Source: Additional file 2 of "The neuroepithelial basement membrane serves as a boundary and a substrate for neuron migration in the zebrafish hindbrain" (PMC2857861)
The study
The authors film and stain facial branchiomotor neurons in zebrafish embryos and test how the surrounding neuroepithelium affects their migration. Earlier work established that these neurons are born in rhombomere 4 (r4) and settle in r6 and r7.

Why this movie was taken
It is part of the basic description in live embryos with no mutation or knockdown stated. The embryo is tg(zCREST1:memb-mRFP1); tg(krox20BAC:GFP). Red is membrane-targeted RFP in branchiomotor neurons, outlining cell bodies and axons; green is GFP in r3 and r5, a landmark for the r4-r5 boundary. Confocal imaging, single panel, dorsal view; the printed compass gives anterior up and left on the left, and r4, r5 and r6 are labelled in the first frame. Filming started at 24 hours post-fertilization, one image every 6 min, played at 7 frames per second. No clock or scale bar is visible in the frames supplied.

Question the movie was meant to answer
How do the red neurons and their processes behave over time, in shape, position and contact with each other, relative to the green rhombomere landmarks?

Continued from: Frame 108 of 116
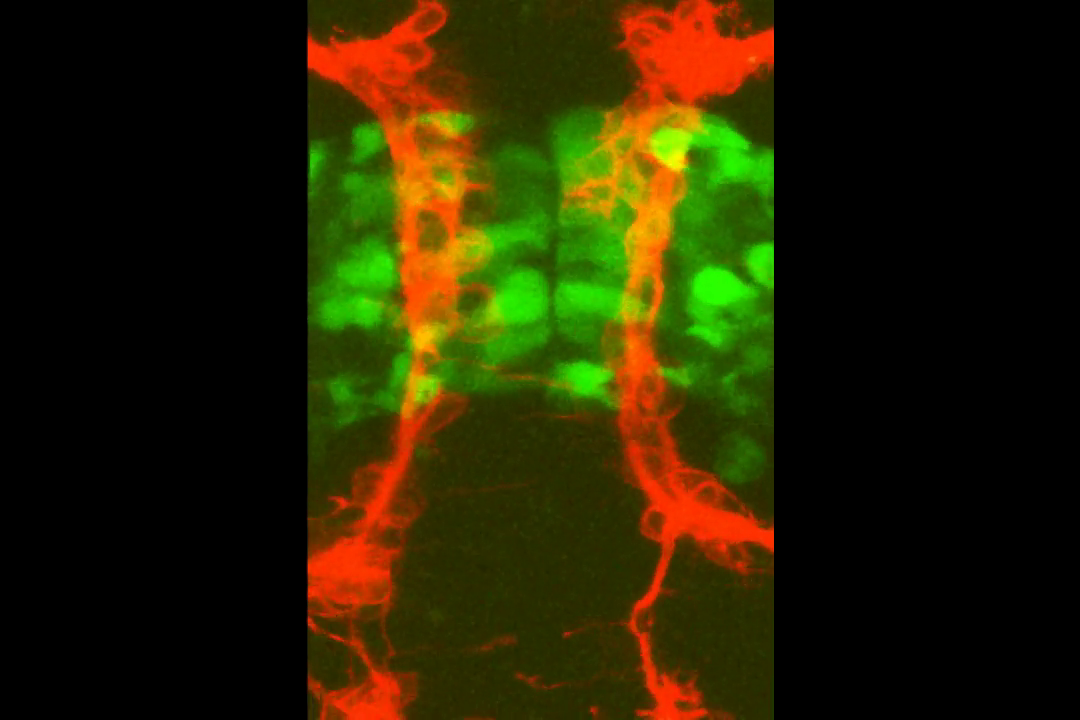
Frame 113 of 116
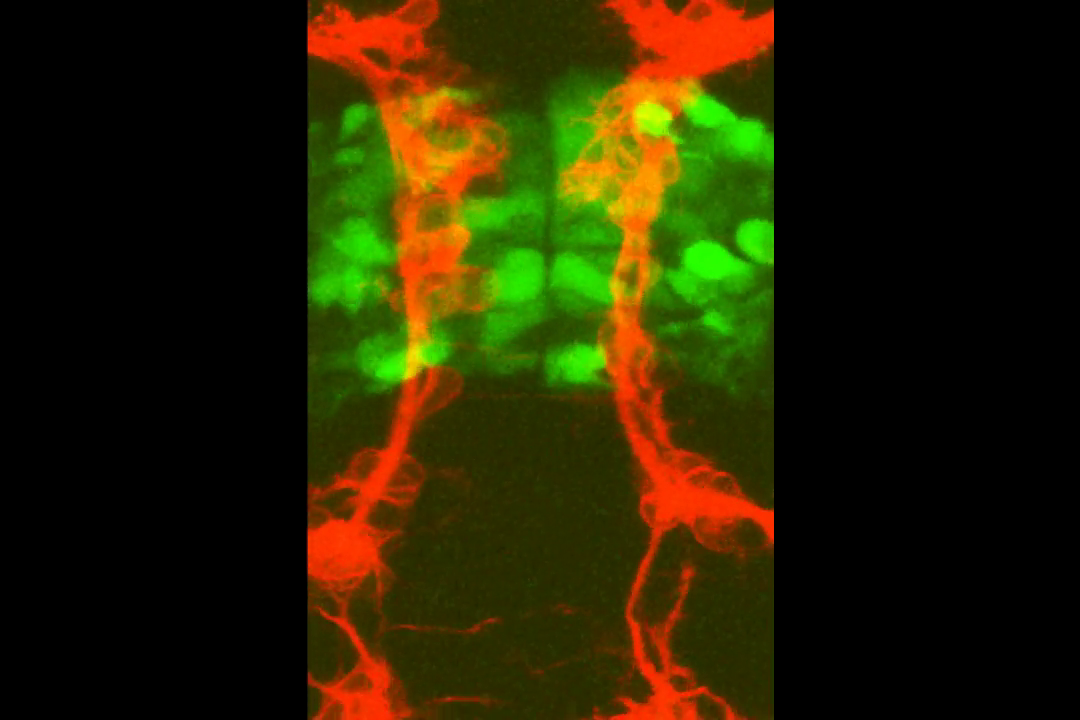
The left r5 neurons have loosened the tight column they had just formed. Their medial edge turned ragged within about 12 minutes, then resolved into separate clumps. The anterior clump swung broadly toward the midline around a large loop, while the posterior edge gained no ground on r6. Consolidation on the axons was therefore temporary, another reshaping phase without advance. The former straggler rounded into a teardrop and also stayed put.

On the right, followers keep sending membrane toward the midline in anterior r5. A gap between these processes and the bundle opened, then closed as membrane thickened there, perhaps as a body filled in behind its protrusions. The oval farther back remained paused. In anterior r6, the chain of outlines lateral to the tract thinned to two parallel strands around a long slit, as if bodies had moved back into the r6 cluster and left their axons. The bright GFP-labelled cell over the bundle became more compact without dividing.

From the posterior right-hand neurons, a process with a swollen tip advanced anteriorly over about 12 minutes, by roughly a cell diameter. Its steady progress and still-attached base favour true, growth-cone-like extension over a focus change, though its cell of origin is unclear.

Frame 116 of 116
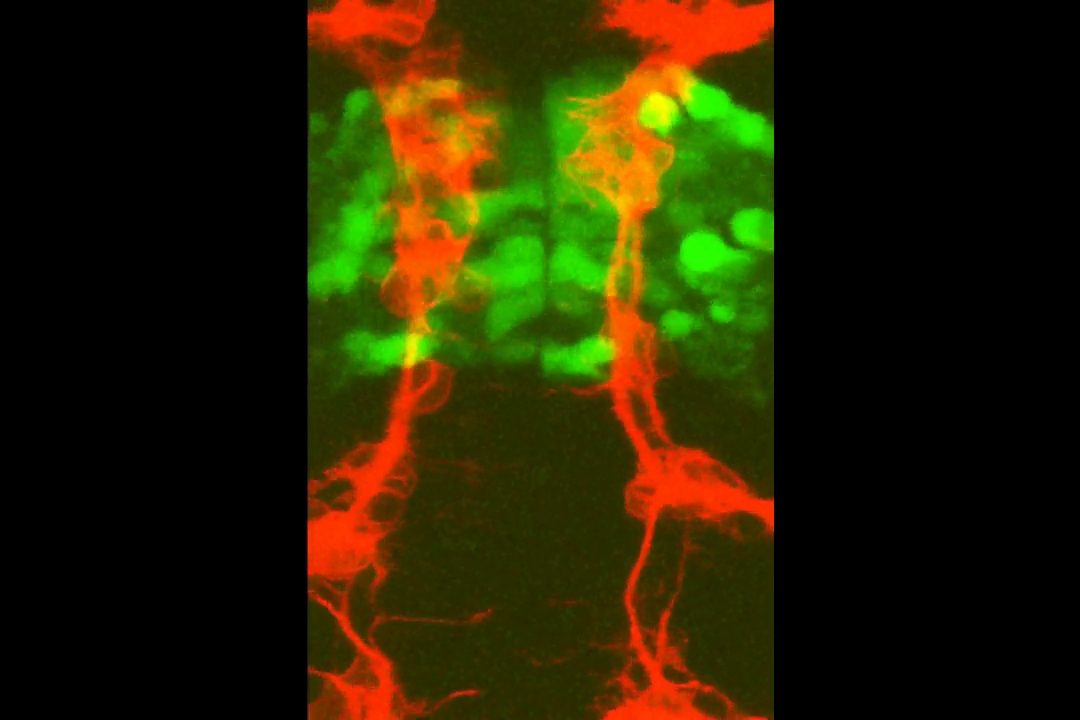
The posterior neurons have made a second, finer link with the right-hand r6 group, lateral to the thick strand that already joined the two. The swollen-tipped process ended short of that group 18 minutes ago; within 6 minutes a thin strand reached it and persisted, while thicker membrane withdrew toward the base. A growth cone making contact and leaving a slim process fits, although its origin remains unclear.

The left r5 column is again reshaping more than travelling. Its posterior medial outline shrank as a rounded one appeared on the axon's lateral side, so a body may have swung around the tract. A large oval farther forward widened, then gave way to a small ring, while the posterior edge gained only slightly on r6 and the former straggler stayed at the border.

On the right, the oval stretched into a slit between parallel strands, perhaps as a body flattened or left. Anterior followers still extend spikes medially. A medial process joins the right tract at the r5-r6 border, separate from the fading left-side process in posterior r5, so each side probably contributed to the earlier branching.

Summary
Facial branchiomotor neurons leave r4 for r6 while their axons stay anchored at the r4 exit, so each advancing body lengthens a trailing axon. The first image, held for six frames, is 24 hpf. Then, right-hand neurons already occupied r6, while left-hand ones spanned r4-r5, with faint membrane out of focus in left r6. By about 26.5 hpf (frame 31) left neurons had clearly reached anterior r6, and a thin process joined them to r4. Right followers crossed r5 beside existing axons and entered r6 by about 28 hpf (frame 46), as the tract thickened. Later r4 neurons began crossing on the left from about 28.8 hpf (frames 54-59). Right-hand re-entry was more halting, with probing and retreat. After refocusing at about 30.8 hpf (frame 74), touching bodies were clearly resolved beside and probably between axons. From about 31.8 to 35 hpf (frames 84-116), cells in r5 mostly spread, rounded and repacked. A chain of right-hand neurons still passed into anterior r6 (frames 91-99), and the left straggler followed, but the main left cluster stalled. Tracts on both sides persisted. They may serve as tracks: elsewhere, ablating the first neuron or its trailing axon disrupts follower migration from r4 into r5 (PMC5055392). The epithelium could also set the path.

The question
The movie answers this partly. Neurons progress through GFP-marked r5 into r6 along persistent lateral tracts, clearest across frames 1, 31, 46 and 59. They contact axons and, from their touching outlines, probably one another (frames 74, 95). Shape changes within 6-12 minutes: medial processes extend and withdraw, and bodies round up and repack (frames 59-64, 84-91, 103-113), often without net advance. Axons stay connected to r4 as bodies move. Individual cells cannot be tracked throughout, because outlines overlap, the field drifts and focus changes. The movie therefore does not itself show whether axons guide followers, or which loops are cell bodies rather than broad protrusions around epithelium. Some r6 cells, and the thick lateral branch from the right r6 group, could belong to efferent neurons born in r6, which zCREST1 reporters also label and whose axons exit there (PMC5055392).

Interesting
1. *Late crowding in left r5.* The left cluster remained mostly in r5 from frames 84 to 116 (over three hours), and its posterior edge made almost no net gain on r6 in the last two. Between frames 55 and 73, left followers covered about two-thirds of r5 in under two hours. Later neurons may migrate less efficiently, the maturing epithelium may hinder them, or new arrivals from r4 may keep the cluster full. Light damage is possible, though right-hand cells were still entering r6. The stall is fairly certain, its cause is not. Test: track sparsely labelled early and late neurons, and transplant them between embryos of different ages.

2. *A second link between posterior neurons and right r6.* A fringed process first reached forward and withdrew (frames 97-104). A swollen-tipped one then advanced beside the existing thick strand, and a slim strand reached the r6 group (frames 110-116). This could be axon growth along, or contact between, motor groups. Extension is moderately certain, origin unknown. Test: photoconvert single cells and trace the process.

3. *A detached neuron reattaching.* A cell medial to the left tract drew onto it and entered r6 (frames 91-99), possibly by pulling on a fine process. Reattachment is moderately certain, the mechanism speculative. Test: sparse membrane and actin labelling, then laser cutting of the tract or link.

